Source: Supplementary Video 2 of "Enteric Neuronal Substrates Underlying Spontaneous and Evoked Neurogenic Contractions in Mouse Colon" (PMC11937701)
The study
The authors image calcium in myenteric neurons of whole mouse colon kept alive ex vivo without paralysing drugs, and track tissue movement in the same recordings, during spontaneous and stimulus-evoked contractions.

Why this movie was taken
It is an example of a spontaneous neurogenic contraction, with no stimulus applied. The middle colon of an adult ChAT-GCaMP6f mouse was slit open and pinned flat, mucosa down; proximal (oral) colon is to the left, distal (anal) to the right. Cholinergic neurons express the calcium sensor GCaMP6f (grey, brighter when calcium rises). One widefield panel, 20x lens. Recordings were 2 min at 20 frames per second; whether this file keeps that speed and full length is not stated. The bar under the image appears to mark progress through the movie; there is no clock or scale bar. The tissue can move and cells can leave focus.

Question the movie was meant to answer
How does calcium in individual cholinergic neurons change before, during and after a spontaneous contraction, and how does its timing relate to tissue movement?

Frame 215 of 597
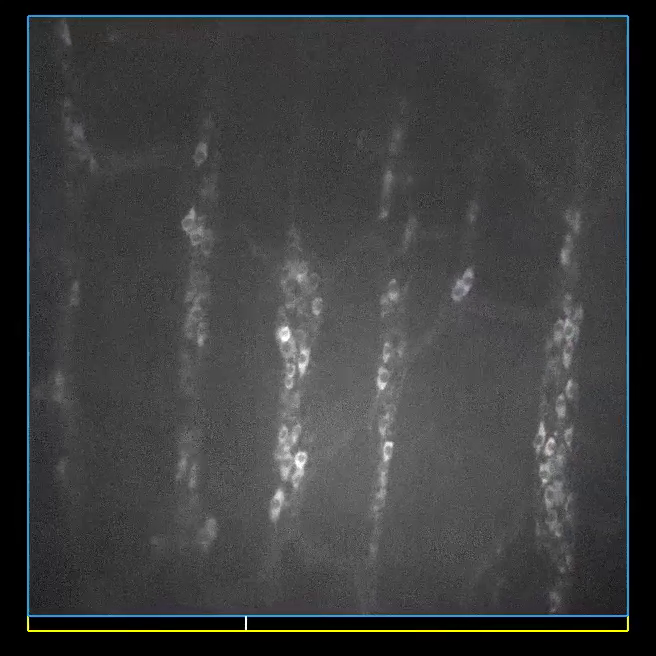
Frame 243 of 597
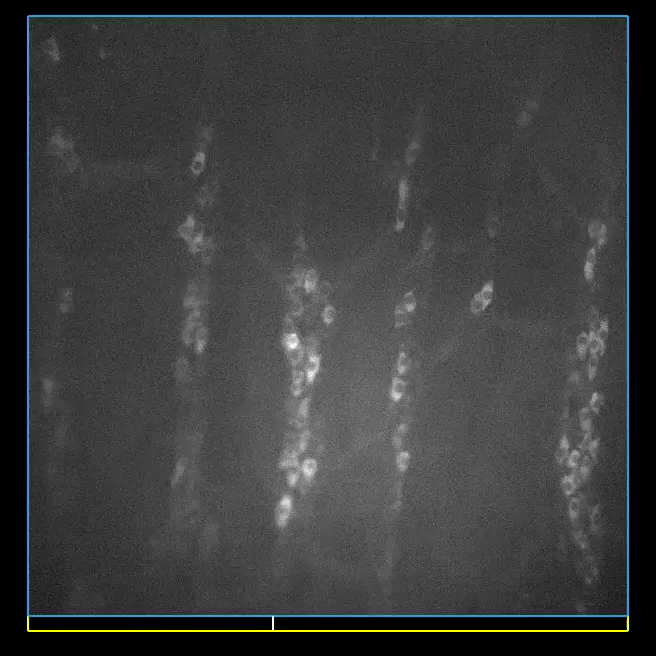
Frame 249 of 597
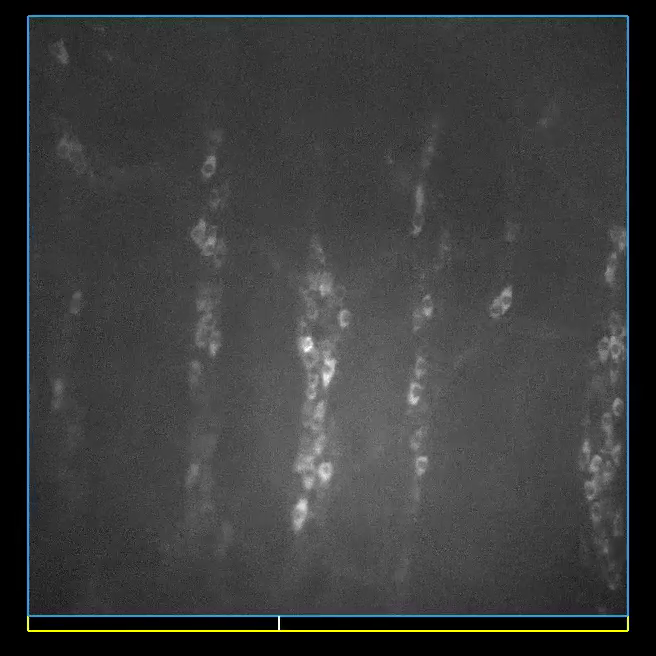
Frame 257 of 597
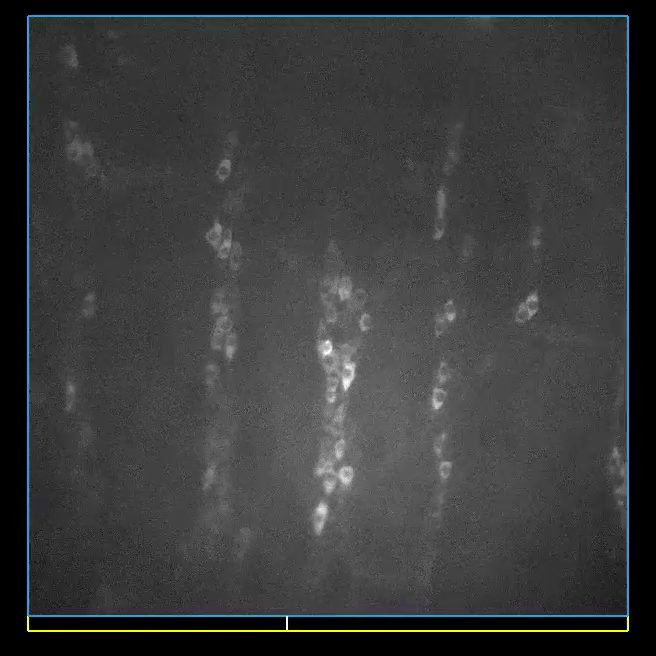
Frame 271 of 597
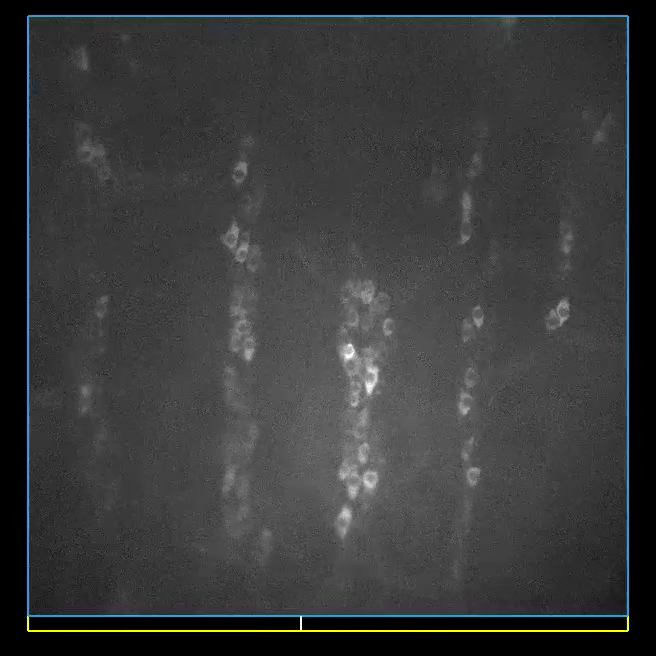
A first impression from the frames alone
Wall switches from moving as a unit to strongly lengthening while cholinergic calcium is still high. Seen: during the oral pull all ganglia travel almost equally. From about frame 215 displacement becomes graded, the anal side reverses first (about frame 225) and the oral side later (about frame 232), and spacing ends about a quarter greater than at frame 1. Overshoot past the starting length argues against simple recoil. Inference: local longitudinal muscle may change from stiff to yielding, perhaps through unseen nitrergic inhibition, while anal muscle pulls. A purely mechanical pull on passive tissue remains possible because muscle and inhibitory neurons carry no visible signal.

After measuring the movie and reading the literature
Colon wall overstretches once, after its contraction pull
In one of six recordings of contracting mouse colon, the imaged patch of wall stretched about 20-24% beyond its starting length as it slid back after the contraction, then recovered; what pulled or loosened it cannot be seen in that movie.

What caused the stretch is untested: no muscle, inhibitory neuron or neighbouring tissue is visible, and strain was never measured under blockade.

What is seen, in 1 of 1 event in this movie, is clear. Rows of ganglia lie across the long axis of the colon, so their spacing reports its length. In the oral pull they travel nearly together, shortening about 5%. As the tissue slides back, spacing grows past its start: 1.21 at frame 319 and a peak of 1.22-1.24 near frame 344, in 3 of 3 adjacent intervals. Two affine fits agree. Circumferential spacing changes by 5% or less, so zoom, focus and squeezing are poor explanations. The anal rows reverse at frames 223-226, the oral rows at 230-234.

The wording needs narrowing. The turn is gradual, fastest near frame 240. The stretch is transient; spacing is back at 1.01 by frame 597. Cholinergic calcium is raised but falling while the wall lengthens, and low at peak strain.

It does not repeat. The same chained fit, which recovers this event at 1.19-1.20 and its closure at 0.99-1.00, finds no such overshoot in 5 of 5 other movies from at most four preparations. Small changes of a few per cent are within its error. In mmc8 the phase is opposite: the field is longest, by 6%, at the oral extreme.

The proposed stiff-to-yielding switch through inhibition is not supported. Travelling together does not show stiffness, and earlier anal reversal follows from the strain itself. In the nitrergic movie the field is shorter, not longer, while nitrergic cells are on. That is another animal, so it lowers the idea without excluding it.

I favour, at about 60%, a mechanical balance: local longitudinal tone falls while the field is drawn anally. Evidence against this too: 0 of 5 pinned preparations repeat it, and the muscle movie is ambiguous. In mmc1 longitudinal streaks fade as one fit lengthens, but a second fit does not. Resting tone lost and regained is the main companion possibility.

The kind of event is known. A strain-mapping review describes distal-to-proximal relaxation after mass peristalsis in rabbit and states that positive strain can be relaxation or passive stretch; rabbit work with fixed ends says contraction in one place requires extension elsewhere. The source paper plots single-region displacement (Figures 2, 4, 5, 8), with no strain in what I opened. What remains new is one measured overshoot alongside cholinergic calcium, in one mouse preparation.

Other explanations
1. Active inhibition makes longitudinal muscle yield: about 10%. Needs muscle calcium, nitrergic calcium and strain together, with and without blockade; not available. For: some nitrergic neurons switch on just after onset (Figure 8). Against: in mmc6, while they were on, the field was shorter than before (1.11 to 1.00; a check: 0.92-0.97), with later values 1.00-1.046; about half of nitrergic neurons shut off; L-NNA left contraction amplitude, duration and propagation unchanged, though strain was not measured. mmc6 is another animal, so this lowers but does not exclude it. Equal travel of ganglia does not show stiffness.
2. Resting tone had already shortened the starting field: about 20%. For: return to 1.01 by frame 597. Compatible with the best reading. Needs a drug-relaxed length; none exists.
3. Circular contraction squeezing the wall longer: about 5%. Circumferential change was under 5%. Further against: mmc3 and mmc4 narrowed to 0.70-0.74 circumferentially in the fits without lengthening past start.
4. Tilt, folds or focus: about 4%. Cells are resolved at frames 1 and 319 and 3 of 3 intervals agree, but a small fold at the start is not excluded.
5. Tracking error: about 1%; the kymograph and three tracking analyses agree.

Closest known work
Nearest: PMC5900429 (opened), review of strain mapping: in rabbit mass peristalsis constriction runs proximal to distal but relaxation runs distal to proximal; positive longitudinal strain rate reflects relaxation or passive stretch; circular contraction can passively lengthen longitudinal muscle. Same kind of event and same ambiguity; differs in species, intact tube and no neuronal calcium.
PMC5401895 (opened): rabbit colon longitudinal strain maps; with fixed ends, contraction in one place requires extension elsewhere. Same principle; no neuronal calcium.
PMC4639702 (opened): mouse colon GCaMP3, tracked nuclei, vector maps of elongation and compression, longitudinal displacement in a spontaneous complex. Closest preparation and method; no overshoot in the passages read.
PMC7040375 (opened by keyword): only reference-list hits. PMC12618367: abstract only. PMC2652183: unavailable.
Left as new: the size and time course of one overshoot in a mouse sheet alongside cholinergic calcium.

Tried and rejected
Sharp switch at 215: rejected, the strain curve is smooth. Zoom, focus, duplicate frames and circular squeeze as sole cause: rejected. Repeat in other movies: 0 of 5. My first fits had few points after the contraction, and mmc4 read nominally above its early value (0.946 to 1.02-1.10 on 6-8 points); I therefore reran all five with renewed points. That gave, relative to the start of each tracked stretch: mmc4 0.86-1.00, end 0.96; mmc3 0.84-1.00, end 0.89-0.95; mmc1 at most 1.06, before the oral pull, end 0.94 (8 or more inliers; longer-segment version failed); mmc6 0.92-1.046, end 1.00-1.05; mmc8 1.00-1.065, end 1.04. The two segment lengths differ by up to about 6% (mmc3), so only the large main effect is safe; small overshoots of a few per cent are not excluded. mmc1, mmc4, mmc6 and mmc8 were tracked from shortly before the event, not from frame 1. No statistics across animals.

